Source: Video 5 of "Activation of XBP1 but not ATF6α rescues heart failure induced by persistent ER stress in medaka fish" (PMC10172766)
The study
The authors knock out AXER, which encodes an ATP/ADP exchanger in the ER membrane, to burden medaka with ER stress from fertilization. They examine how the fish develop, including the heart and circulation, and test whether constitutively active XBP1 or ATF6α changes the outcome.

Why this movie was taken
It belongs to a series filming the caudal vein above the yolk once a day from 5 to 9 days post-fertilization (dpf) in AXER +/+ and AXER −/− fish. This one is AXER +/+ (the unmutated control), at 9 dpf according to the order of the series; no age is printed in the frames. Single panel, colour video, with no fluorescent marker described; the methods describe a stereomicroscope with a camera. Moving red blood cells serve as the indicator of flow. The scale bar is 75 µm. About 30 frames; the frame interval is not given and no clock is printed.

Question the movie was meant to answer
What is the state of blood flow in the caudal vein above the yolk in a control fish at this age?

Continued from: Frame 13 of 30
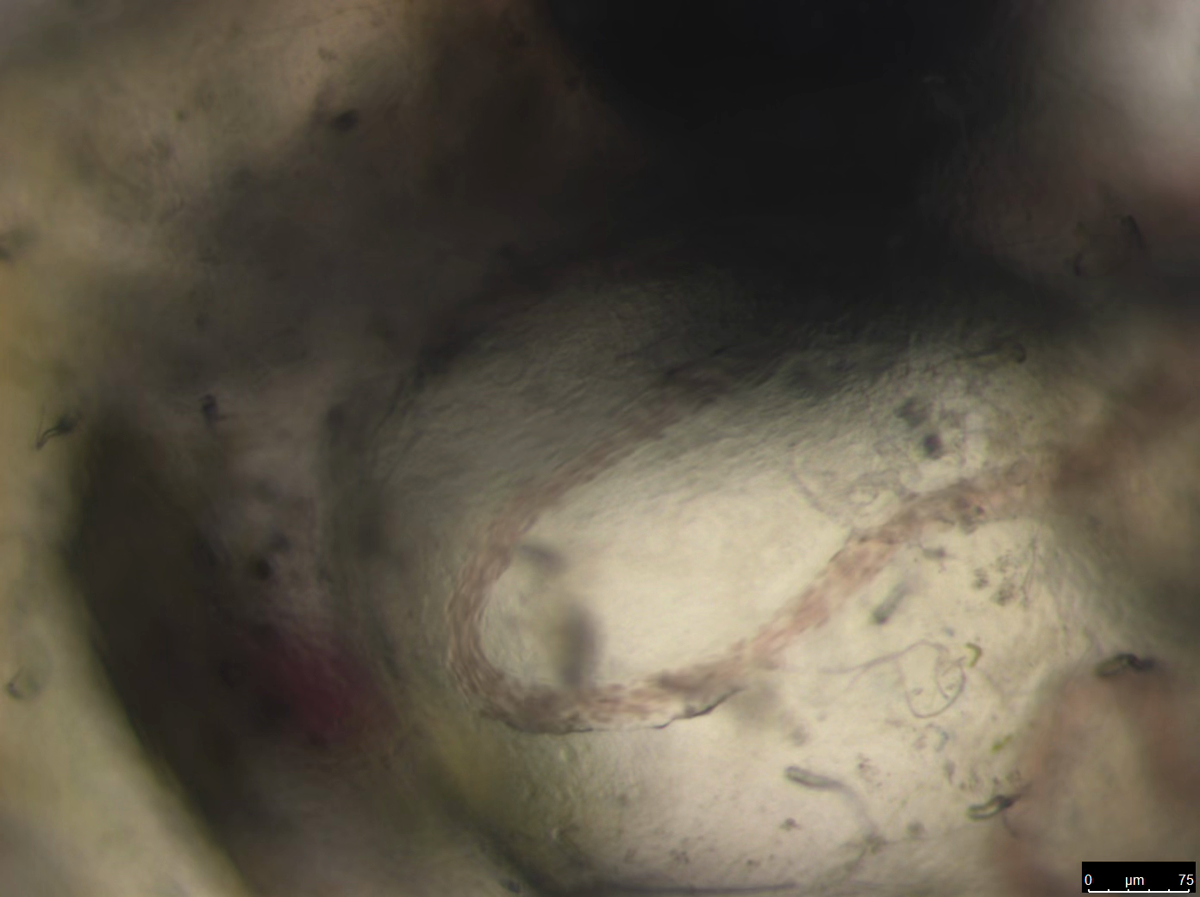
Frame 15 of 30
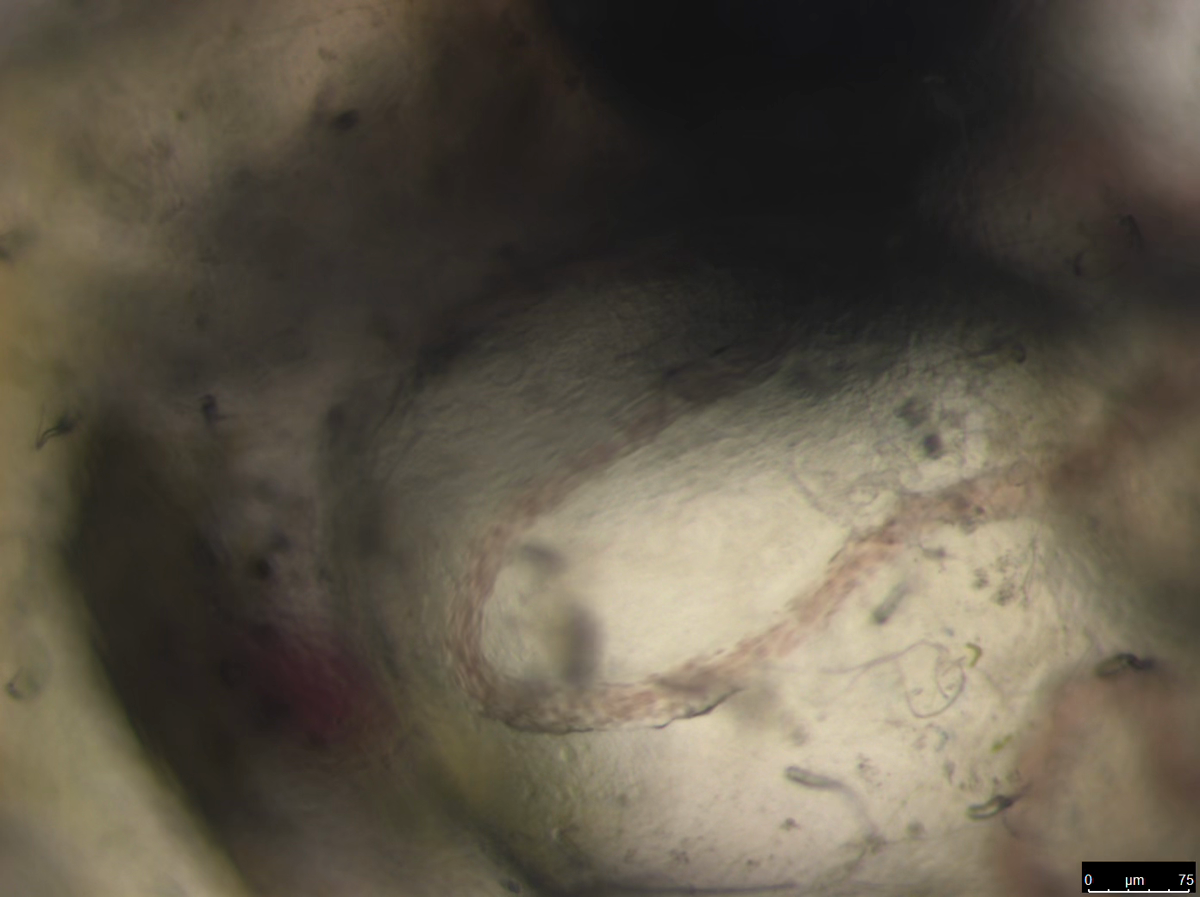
Venous return falls gently from its fast phase but does not stop. Red cells advance about 38 µm into frame 14 and 36 µm into frame 15, against 42 µm before, always toward the limb beyond the dark process. The easing is small and gradual.

The deeper structure goes through both halves of its cycle in these two frames. It finishes emptying beside the dark tissue at frame 14, where haemoglobin colour reaches its palest, and its middle reddens again at frame 15 while the near side stays pale. The same order, middle first, preceded the fillings at frames 8 and 12, so blood is probably entering again.

Erythrocytes beyond the dark process remain mostly short and separable, and the column is looser at the lower bend, with pale, plasma-rich gaps between granular cells. The vein keeps its calibre, so this is uneven cell spacing in an open vessel. Cells further round the bend still lie lengthwise, probably partly through alignment with the flow.

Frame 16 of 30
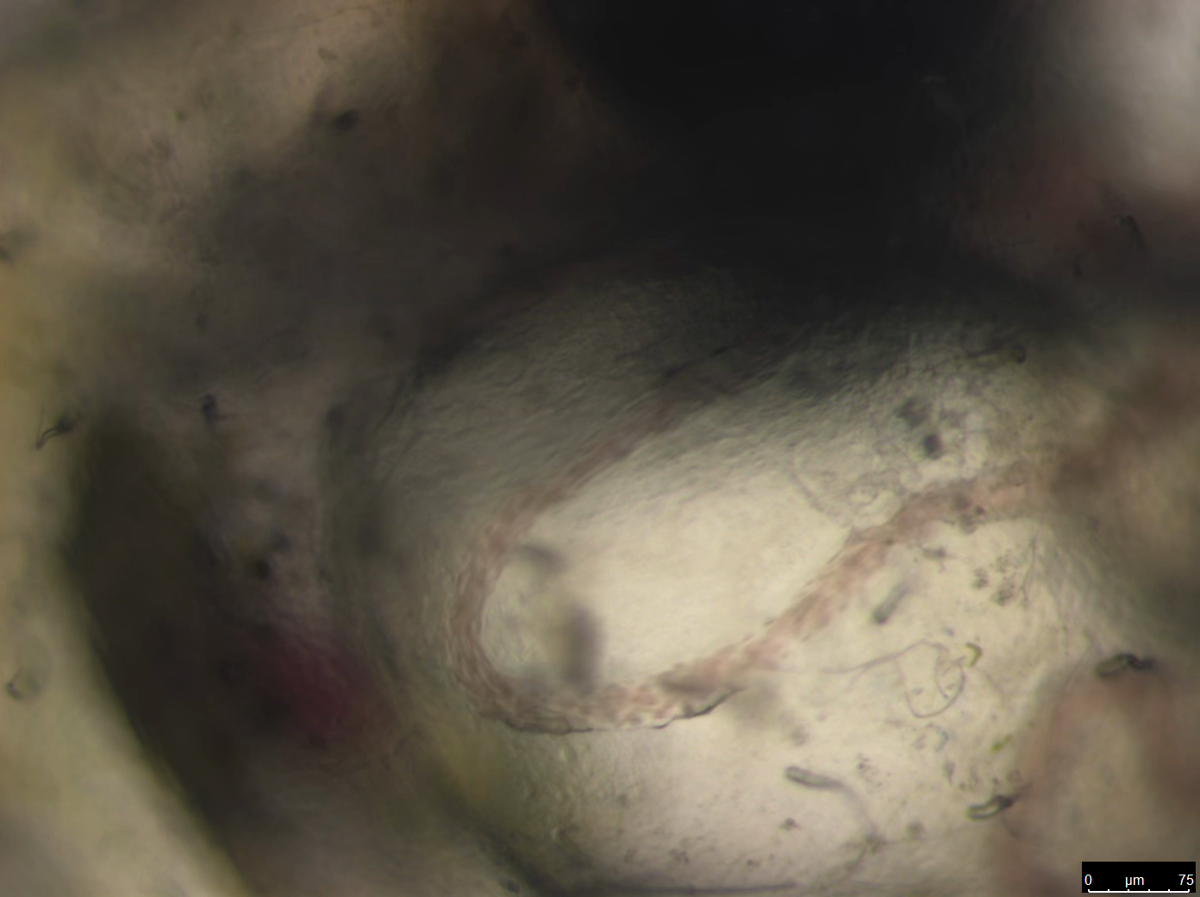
Blood returns to the side of the deeper structure nearest the dark tissue, ending the spell since frame 13 in which that side stayed pale. The haemoglobin colour there deepens and moves inward, while the far edge brightens and the pigment processes over it stay put. This reverses the shift seen at frame 13, so blood, or the chamber wall enclosing it, seems to move back and forth across the structure. That fits a beating heart chamber better than steady flow through a vessel, though its identity is unconfirmed.

Venous return continues in its slower phase, with red cells advancing about 34 µm in the same direction. Erythrocytes around the bend merge into smoother streaks, while those near the dark process stay short, with plasma-rich gaps between them. The mixed pattern probably reflects uneven packing, since the cells are not moving faster. The vein keeps its calibre and stays open, and slow return accompanies this refilling as it did at frame 12.

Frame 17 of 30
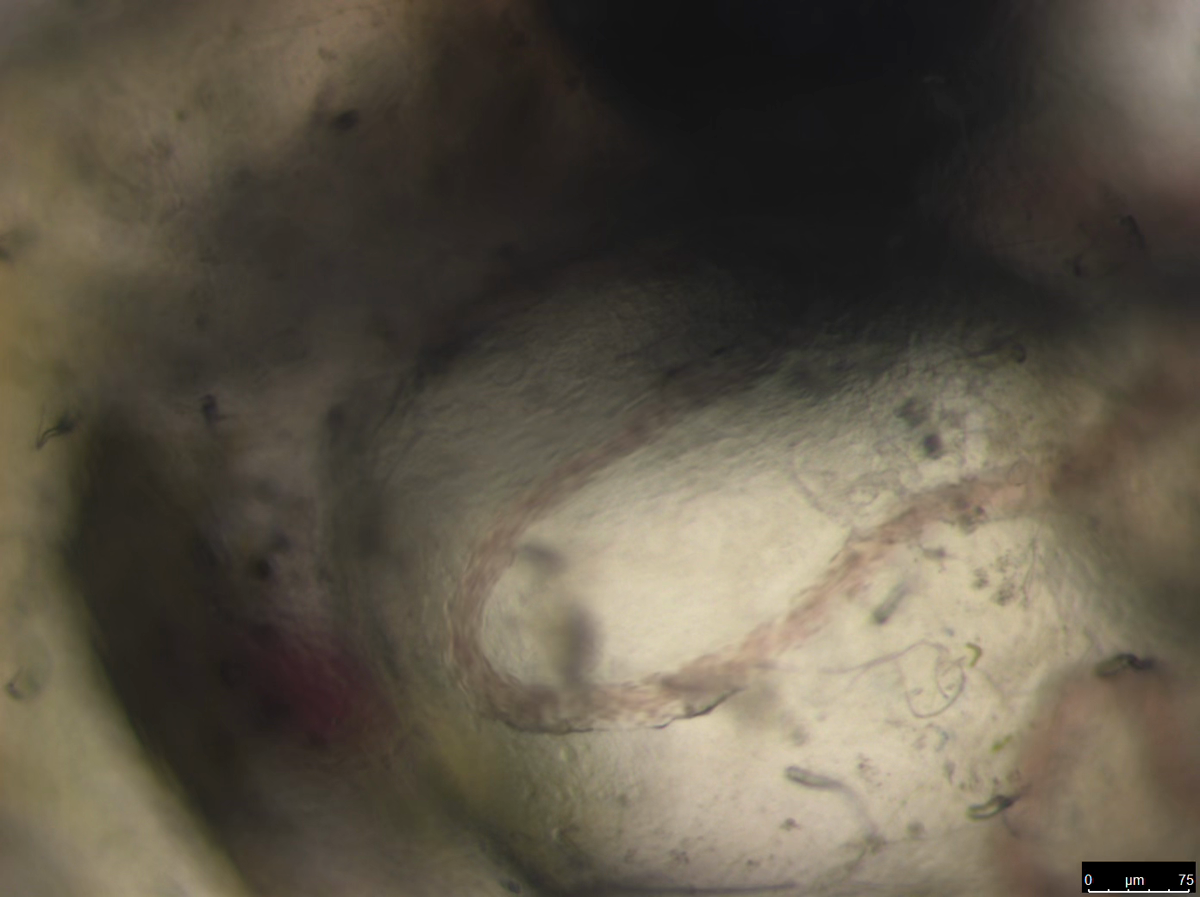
Venous return has sped up along the whole visible curve while the deeper structure loses blood again. Red cells advance about 41 µm into this frame, against about 34 µm into the last, in the same direction. Erythrocytes near the dark process, short and separate a frame ago, are drawn into streaks like those around the bend, although streaking alone has been a poor guide to speed. Cells also pack more densely at the lower bend, while a pale, probably plasma-rich margin persists beside the process, within an unchanged calibre.

In the deeper structure, haemoglobin colour fades and the boundary with its bright far side softens, only one frame after refilling, while the overlying pigment holds still. This repeats the emptyings that began at frames 5, 9 and 13, spaced about four frames apart, and supports a beating chamber. Faster return has accompanied each of them. Atrial filling during ventricular contraction could explain the pairing, but the chamber is unidentified, and a regular rhythm in so few frames could still be aliased.

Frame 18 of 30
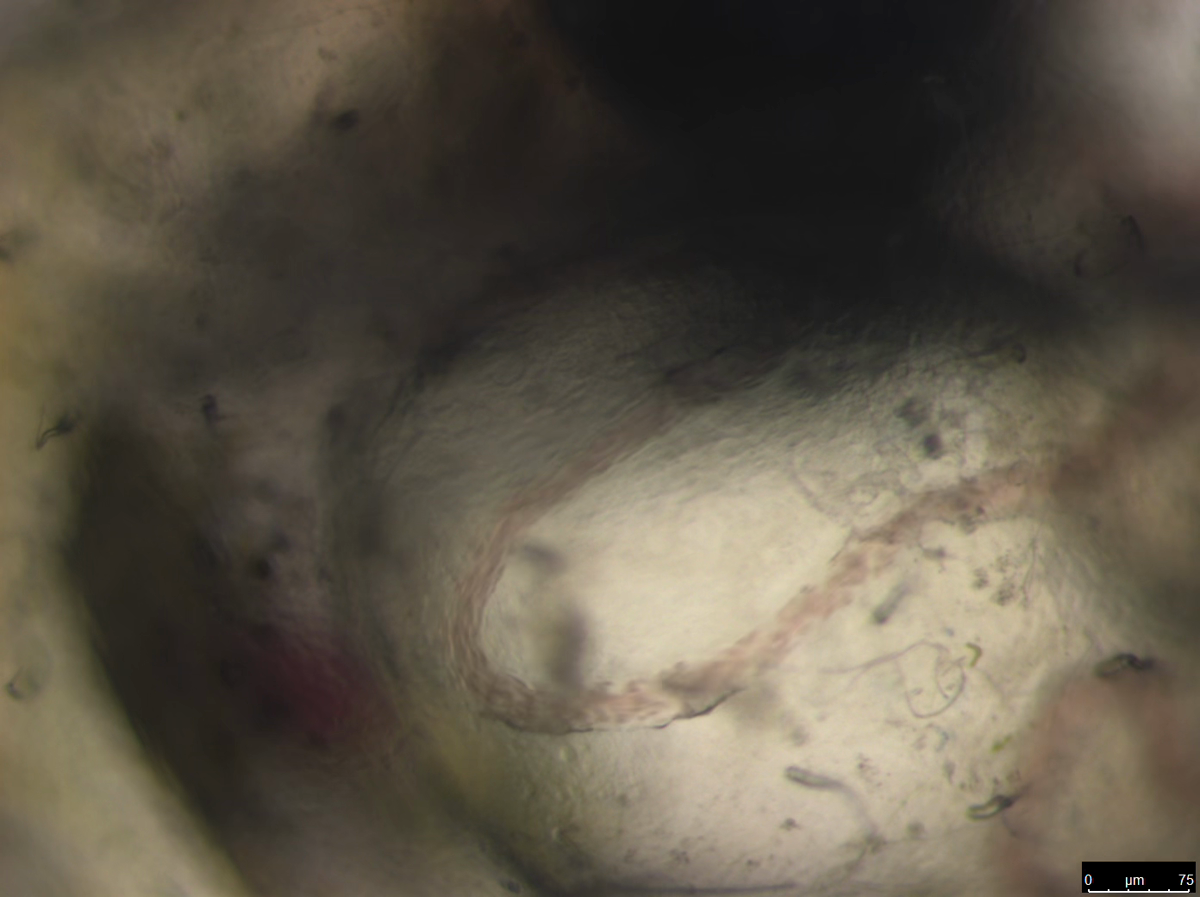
The deeper structure finishes emptying while venous return stays fast. Haemoglobin colour beside the dark tissue, already fading a frame ago, now reaches its palest, with the overlying pigment in place. Emptying over two frames also ran through frames 5–6, 9–10 and 13–14, so this is a repeated part of the cycle.

Red cells in the vein advance about 40 µm, almost as far as into the last frame, and in the same direction. Erythrocytes around the bend nevertheless separate from broad smears into fine lengthwise lines, and those at the lower bend become granular with a ragged inner edge, so sharper cells again do not mean slower flow. Along the limb beyond the dark process, erythrocytes are more loosely spaced, with paler, plasma-rich patches between clusters. Uneven packing and cell depth explain this variety best.

No stretch of the vein empties or narrows, so this control fish keeps an open, well-supplied return path.

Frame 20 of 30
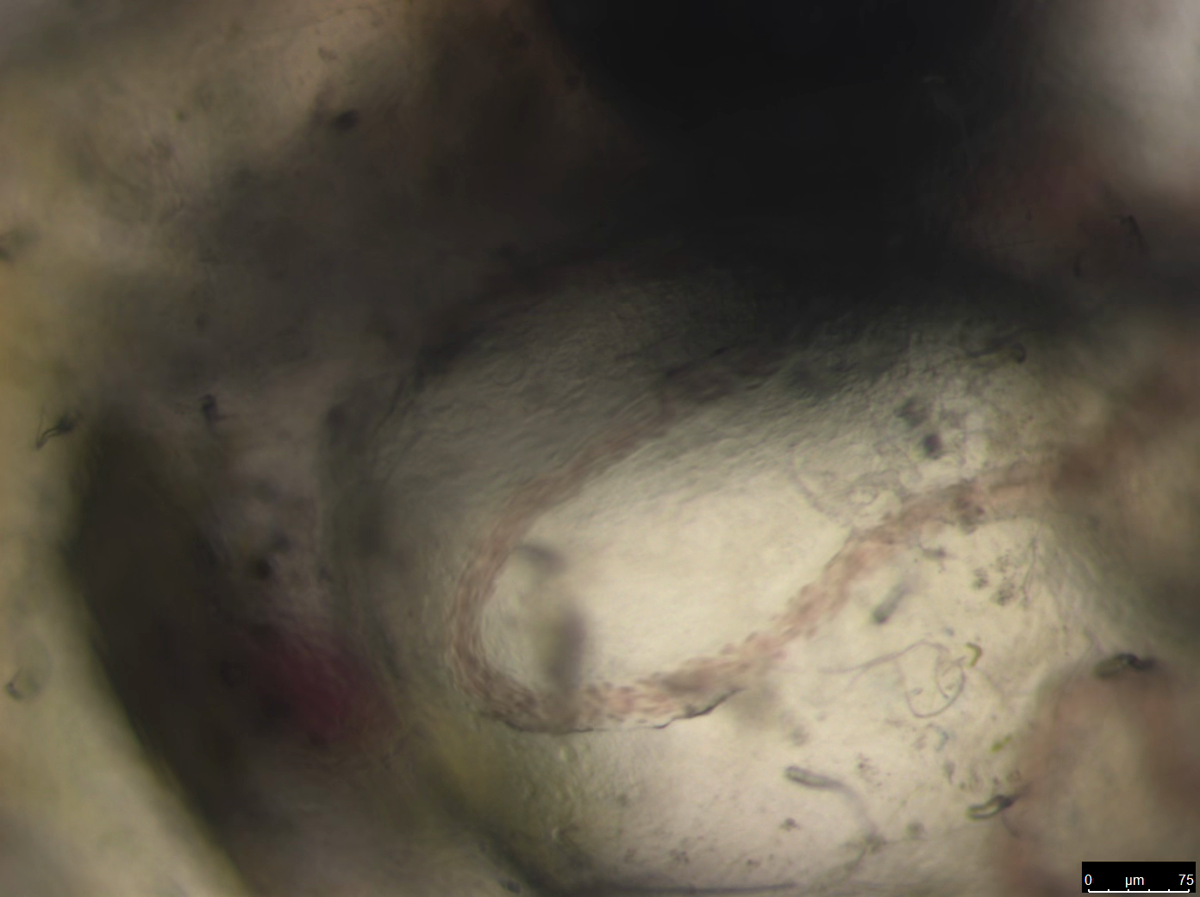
Blood refills the deeper structure while venous return slows. Its middle reddens at frame 19 while the side nearest the dark tissue stays pale. By frame 20 haemoglobin colour deepens on that near side and reaches inward as the far side pales, with the pigment over it in place. This repeats the shift at frame 16, so blood or a blood-filled wall again moves across the structure, as expected of a beating chamber, though a nearby pulsing vessel is not excluded.

Red cells advance about 34 µm into frame 19 and only about 29 µm into frame 20, against 40 µm before, in the same direction. Slow return has now accompanied the fillings at frames 4, 8, 12, 16 and 20, so venous flow probably pulses with the structure. A chamber that takes no venous blood while it pushes blood onward, as an atrium does when it contracts to fill a ventricle, would explain this, but neither chamber is identified.

Erythrocytes along the limb look short and separate with plasma-rich gaps, and those at the lower bend are granular, within an unchanged calibre, so flow has not stopped.

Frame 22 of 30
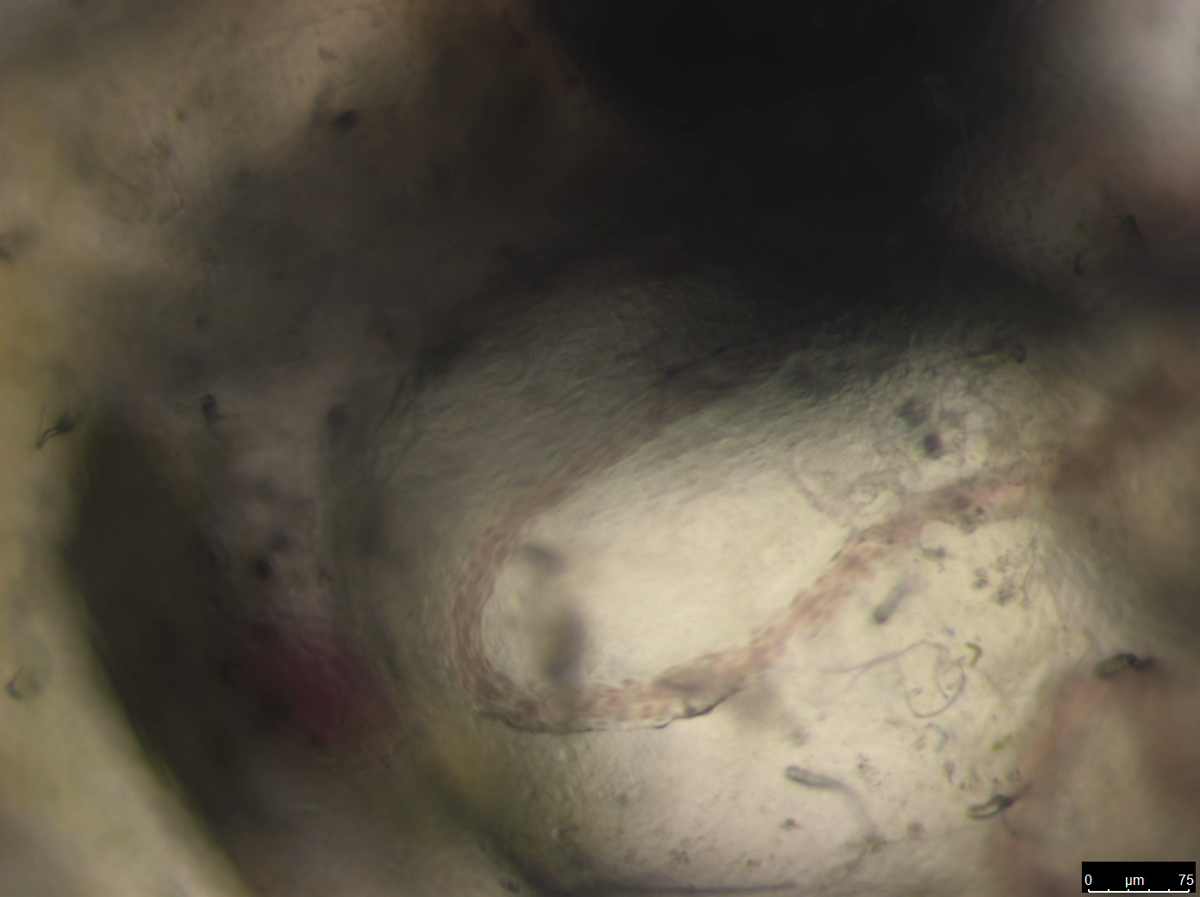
The deeper blood-filled structure empties again over two frames, and venous return quickens with it. Its haemoglobin colour begins to fade beside the dark tissue at frame 21. By frame 22 that side is grey-brown and redness remains mainly toward the far side, while the overlying pigment stays put. Emptyings that begin at frames 5, 9, 13, 17 and 21, with refillings between them, show a fairly regular cycle of roughly four frames. Sparse sampling could still alias a faster beat, so this gives no true heart rate. A regular cycle favours a beating chamber, but a pulsing vessel remains possible.

Red cells advance about 36 µm into frame 21 and about 41 µm into frame 22, up from 29 µm before. The rise accompanies this emptying as it did the earlier ones, so pulsatile return in step with the chamber is now the best reading. Cells at the lower bend look softer and less granular, but those near the dark process remain short and separable, so their look is still a weak guide to speed. The lumen stays open.

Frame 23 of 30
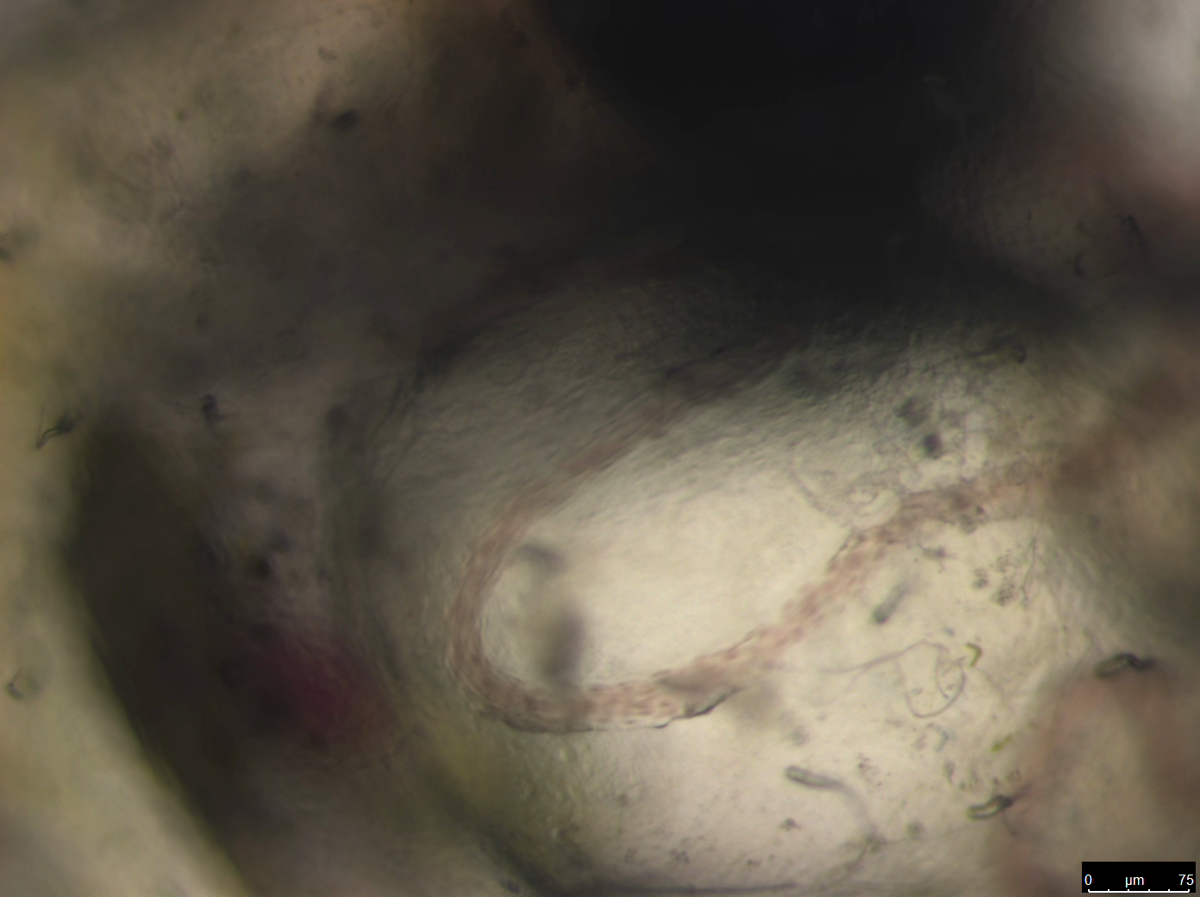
Blood keeps returning through the control vein but slows again. Red cells advance about 34 µm into this frame, against about 41 µm into the last, in the same direction. Their appearance gives opposite signs in the two limbs. Around the bend the fine lengthwise lines of erythrocytes have merged into smooth smears, while past the dark process cells are short and separate, with plasma-rich gaps and a ragged column edge.

In an unbranched vessel of steady calibre, blood cannot speed up in one stretch while slowing in the next. Local packing and cell depth must therefore shape the streaks, and how far the cell pattern advances is the better measure of flow.

The deeper structure stays grey-brown beside the dark tissue, while its middle begins to regain haemoglobin colour. Slower return at the start of refilling matches the earlier cycles, and the four-frame rhythm would put filling of the near side near frame 24.

